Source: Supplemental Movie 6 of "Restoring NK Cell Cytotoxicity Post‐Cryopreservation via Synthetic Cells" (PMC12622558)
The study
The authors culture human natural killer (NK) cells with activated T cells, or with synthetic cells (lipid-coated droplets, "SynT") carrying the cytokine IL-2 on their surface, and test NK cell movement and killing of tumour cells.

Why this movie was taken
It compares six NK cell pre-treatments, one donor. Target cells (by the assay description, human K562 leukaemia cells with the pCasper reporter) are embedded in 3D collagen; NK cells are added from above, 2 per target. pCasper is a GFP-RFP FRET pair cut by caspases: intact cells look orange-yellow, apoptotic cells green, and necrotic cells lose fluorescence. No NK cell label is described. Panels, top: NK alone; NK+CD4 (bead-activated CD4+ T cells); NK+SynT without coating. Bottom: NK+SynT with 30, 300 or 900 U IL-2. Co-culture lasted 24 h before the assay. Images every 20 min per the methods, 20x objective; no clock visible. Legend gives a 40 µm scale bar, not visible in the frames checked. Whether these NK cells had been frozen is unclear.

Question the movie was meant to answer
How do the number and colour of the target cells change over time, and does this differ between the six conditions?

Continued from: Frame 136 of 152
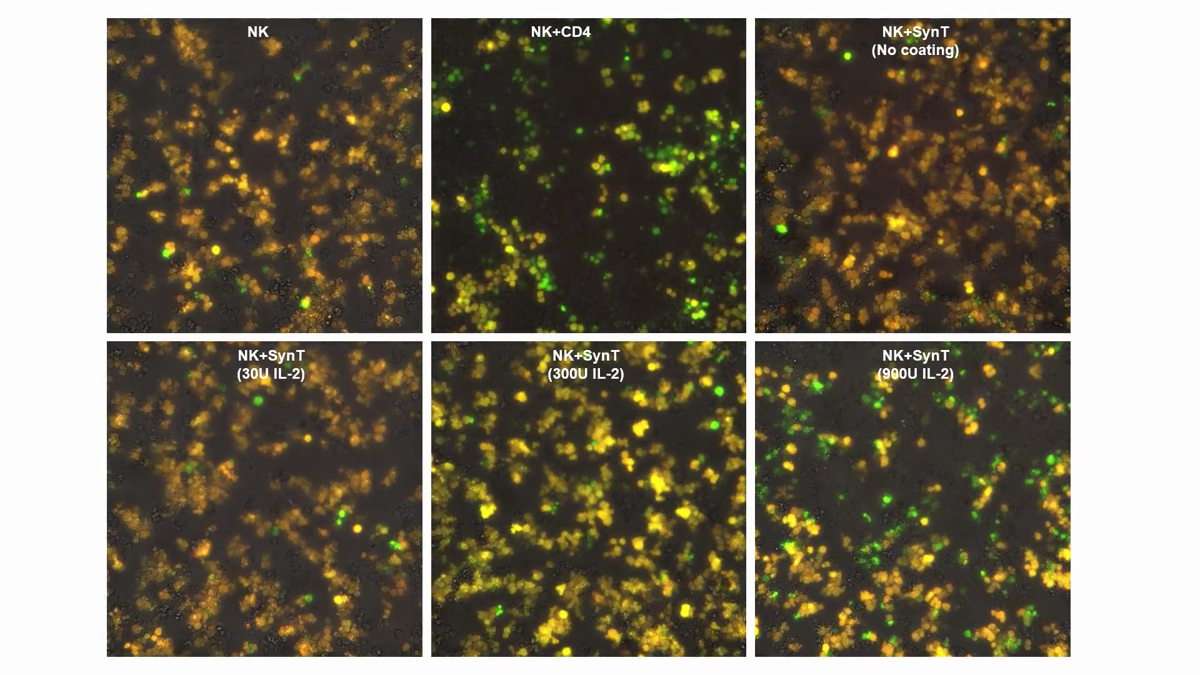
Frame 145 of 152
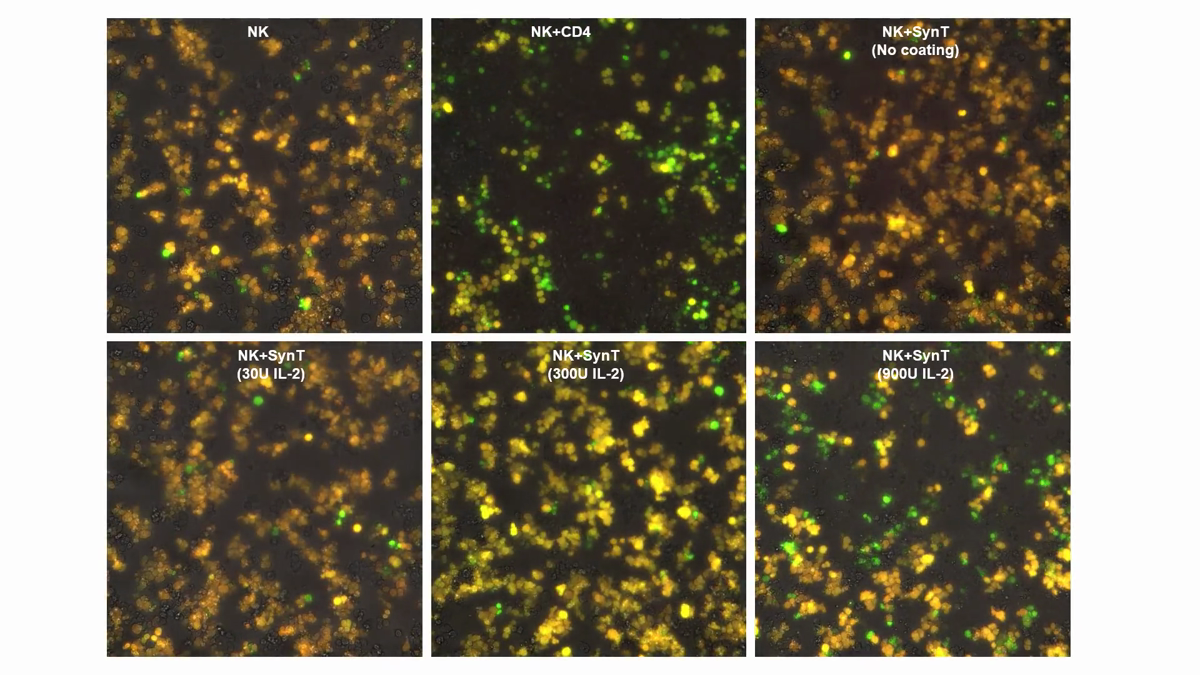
Killing in NK+CD4 and at 900 U continues at a modest pace, with membrane failure removing old apoptotic cells about as fast as caspases create new ones. In NK+CD4, targets at lower centre newly show cleaved pCasper beside an earlier hit, and the lower-right group stays heavily converted. Dim apoptotic cells in the middle of the field fade further, leaving a wide, nearly target-free zone. At 900 U, the central patch thins to separate fragments while cleaved reporter becomes more prominent toward the right. This fits NK cells still killing locally as earlier victims leak, though drift out of focus could hide some cells.

At 300 U, a small cleaved body emerges beside a bright target right of centre about midway and persists, but most neighbouring cells stay intact. At 30 U, one target at upper left becomes cleaved at the end. NK alone and uncoated gain little death, and their recent apoptotic cells still hold reporter.

Unlabelled, target-sized cells now form obvious clumps in NK alone, uncoated and 30 U, which fits K562 without reporter growing unchecked. None resolve in NK+CD4, either because they too were killed or because they lie out of focus. With 300 U still so close to the controls, the response looks more like a threshold between 300 and 900 U than a graded rise, tentatively, given one field each.

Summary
K562 targets in collagen are hunted by NK cells whose killing capacity was set by the preceding co-culture. Granzyme B or death-receptor signalling would activate caspases, which cleave pCasper; later membrane rupture releases the reporter. After the opening still (frames 1 to 9), nearly every frame is a new image, about 109 in all; at 20 minutes each the movie spans roughly 36 hours, and 18 frames are about 5 hours.

At frame 1 nearly all targets are intact, apart from a few apoptotic cells in each panel. Isolated deaths appear by frame 28 (about 5 h). Apoptosis exceeds background in NK+CD4 by frame 64 (about 15 h), with 900 U only slightly behind, and spreads in local groups to frame 118 (about 29 h). Visible apoptotic foci then level off as new deaths are offset by reporter loss. By frame 145 both fields contain fragments, dim dead cells and target-poor gaps, although NK+CD4's middle was already sparse at the start. Elsewhere deaths stay few, and single or paired targets become multicellular clumps, so K562 cells are probably dividing. Target number therefore reflects growth minus death. NK cells and their contacts could not be identified.

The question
The movie answers partly. Targets shift from intact to cleaved reporter most strongly in NK+CD4, then at 900 U. At frame 145 about 64 and 52 apoptotic foci are visible there, against 10 or fewer in each other condition. Intact foci fall by about 40% in NK+CD4 (124 to 76) and 30% at 900 U (153 to 105), but change by less than 15% elsewhere even though growing clumps merge and are undercounted. NK alone, uncoated SynT and 30 U gain only scattered apoptotic cells. 300 U stays close to these controls despite yellower cells, so a threshold between 300 and 900 U is possible but unproven. These counts are approximate because targets clump, blur and lose reporter. One field and donor per condition, unequal baselines and no target-only control limit the ranking.

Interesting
1. Surviving targets appear to multiply, and so do unlabelled cells of target size, probably K562 without reporter (NK alone and uncoated, frames 46 to 145). In NK+CD4 no unlabelled clumps resolve at the end, which could be a second, reporter-free sign of killing, or poor focus, since transmitted contrast there fell early. Fairly sure of the growth, unsure of the loss. Test with a nuclear label for all targets, an NK marker and a target-only control.

2. Apoptosis occurs in patches in NK+CD4 and at 900 U (frames 82–145). This could mean serial killing, for which an IL-2-activated NK cell has capacity for about four targets [PMC1828617], NK swarming or uneven NK entry; target clustering alone might also produce it. Fairly sure of the patches, unsure of the cause. Label NK cells, image in 3D and compare death spacing with randomised target positions.

3. Intact targets drift toward the cleaved tint across the whole field in NK+CD4 and, less, at 300 and 900 U, but little in NK alone, uncoated or 30 U. This could be widespread sublethal caspase activity or different display scaling. Individual bright yellow targets near display saturation often then switch within one to three images (30 U, frames 58 to 63; uncoated, 83 to 86; 300 U, 85 to 86), while others stay yellow or vanish, so their colour alone does not show partial cleavage. Low confidence. Measure raw single-cell FRET ratios at fixed exposure, with a caspase inhibitor and a membrane dye.

